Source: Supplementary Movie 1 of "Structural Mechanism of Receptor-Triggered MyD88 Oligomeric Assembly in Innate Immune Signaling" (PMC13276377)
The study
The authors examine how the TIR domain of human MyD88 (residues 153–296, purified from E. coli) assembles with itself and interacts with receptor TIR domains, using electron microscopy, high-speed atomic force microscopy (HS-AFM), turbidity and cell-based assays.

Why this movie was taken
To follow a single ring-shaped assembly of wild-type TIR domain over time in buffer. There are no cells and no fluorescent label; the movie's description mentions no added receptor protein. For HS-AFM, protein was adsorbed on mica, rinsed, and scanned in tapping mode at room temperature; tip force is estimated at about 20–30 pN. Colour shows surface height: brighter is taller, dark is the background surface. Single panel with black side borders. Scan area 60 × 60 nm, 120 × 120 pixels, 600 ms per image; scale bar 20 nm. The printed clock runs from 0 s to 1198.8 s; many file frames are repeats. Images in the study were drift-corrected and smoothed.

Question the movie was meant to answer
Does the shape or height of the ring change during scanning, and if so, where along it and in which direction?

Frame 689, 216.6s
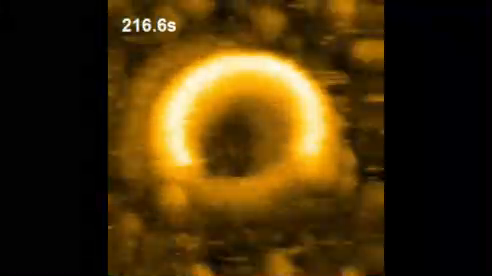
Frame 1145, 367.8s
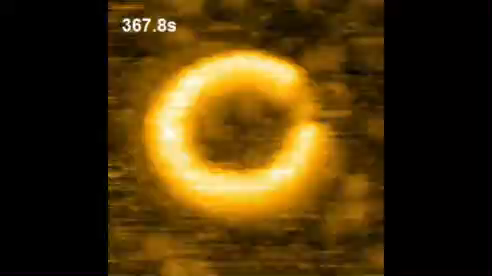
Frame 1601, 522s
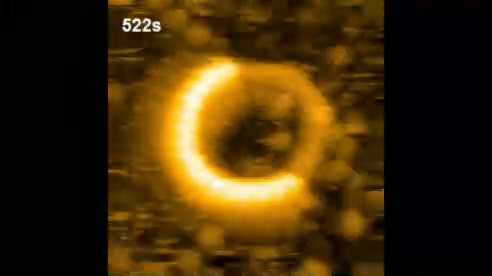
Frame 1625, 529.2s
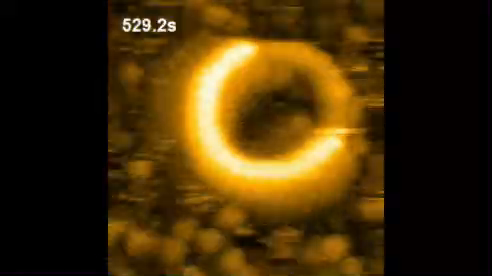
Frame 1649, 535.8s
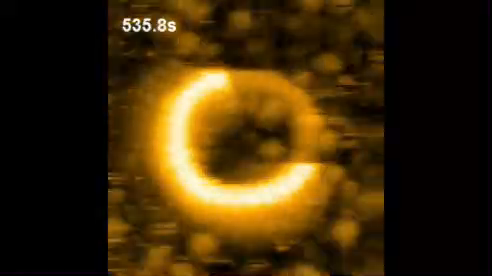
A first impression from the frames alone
The wall has at least two height states: a tall wall and a low continuous ridge that outlasts it by about 500 s. Frames: when the wall drops at 211.8-216.6 s, a lower ridge remains along the ring path. It stays closed until 708.6 s and looks fairly even in height while the tall arc above the gap edge gains and loses length. Inference: the wall is layered, with a more stable basal strand on mica and a labile upper strand, which may template regrowth. Whole domains tilting to a lower, stable pose would look similar. A discrete two-level wall is not described in the background.

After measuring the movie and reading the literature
Two-storey protein ring loses and rebuilds upper storey
In one filmed ring, parts of the upper of two protein layers fell off and partly regrew over about 500 seconds while a lower layer stayed closed beneath, which the authors already report and explain.

The first reader saw a low ridge completing the circle where the tall wall had dropped, and proposed a layered wall. Both hold for the single ring filmed, and both are in the source paper.

Three tests are missing: height in nm cannot be read from this movie, no second plain ring is available, and no regrowth without a lower strand was seen. A fourth, ridge radius, came out unclear.

What is seen: low and tall stretches share the contour in 212 of 213 sampled frames from 675 to 2166, and in 0 of 95 frames before. A strict two-level test passes in 206 of 213, against 1 of 95 intact frames. The low ridge sits at index 0.48-0.50, the tall wall at 0.88-0.89 and background near 0.16. The step spans about 8 degrees, less than one subunit. The ridge is closed in 213 of 213 sampled frames, 211.8 to 708.6 s, and broken in the next ones. Over it the median gap shrinks from 108 to 40 degrees, then grows to 132.

Against the title's word 'outlasts': after about 709 s, exposed low ridge falls from 146 degrees to about 44 while tall wall remains (approximate), leaving a mainly tall arc. The low strand survives the upper strand locally, not the assembly.

The best explanation is a double-stranded filament lying strand on strand. Published sections from this movie give 6.5 and 3.2 nm, two and one TIR domains, and cryo-EM shows 6.6 nm double rings. Tilting domains are unlikely because of those heights and the cryo-EM layers. The radius does not exclude tilt: registered on the tall arc the low ridge lies about 0.9 nm inward, outside the intact-ring range, while the ellipse fit said slightly outward. The cause of removal is untested; the main text accepts partial tip action, while the rebuttal thinks this force unlikely to disrupt assemblies. Templating, and stabilisation by mica, are inferences.

The other movies do not test it: one is an animation, the other too coarse with receptor added.

The paper says the upper ring disintegrated while the lower remained intact and regenerated on it; Fig. 5 draws this and Supplementary Fig. 1 plots the heights. I opened all seven main figures and Supplementary Figs. 1 and 9. The nearest outside work is half-height single rings of proteasome alpha7. What remains, the later loss of bare lower strand, is one event already displayed in Supplementary Fig. 1c,f. Interest is low.

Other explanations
1) Whole domains tilt to a lower pose: about 4%. For: possible inward offset of 0.9 nm. Against: published half height, cryo-EM layers, sharp edges. The movie alone does not exclude it. 2) Tip compression or feedback artefact as the source of the low level: under 2%. Against: the ridge is closed in 213 of 213 frames and edges move along the ring (kymograph); authors estimate deformation of only a few percent. Tip as a partial cause of removal is accepted in the main text, although the rebuttal checks pN unlikely to disrupt assemblies; untested here. 3) Display scaling: rejected for level separation, both levels share a frame in 212 of 213. 4) Debris or a continuous spread: rejected, 206 of 213 frames two-component against 1 of 95 intact. 5) Mica adhesion, rather than intrinsic stability, holds the low strand: compatible with the main explanation, plausible, not separable.

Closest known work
PMC13276377 (source, opened): same movie, same levels, same explanation; nothing essential is left as new. Nearest outside it, PMC5684232 (opened, passages read): HS-AFM of proteasome alpha7 double rings, single ring about half the height; same half-height logic, but whole rings separate and no strand ends retract or regrow. PMC8110528 (opened, passages read): MAL-seeded MyD88 TIR two-stranded microcrystals growing unidirectionally, with interstrand contacts proposed to induce the loop change; different strand arrangement, no height states. PMC11394124 (search abstract only): TLR2-nucleated MyD88 TIR assembly.

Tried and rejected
Colour to nm: not possible, Fig. 5's display range differs from the movie. Late tracking after frame 2200: only approximate, arc lost by about frame 3235. Single-layer regions in Movie 3: too coarse. Using radius to exclude tilt: abandoned, because ellipse fit gives 2-6% outward and tall-arc registration 0.9 nm inward.

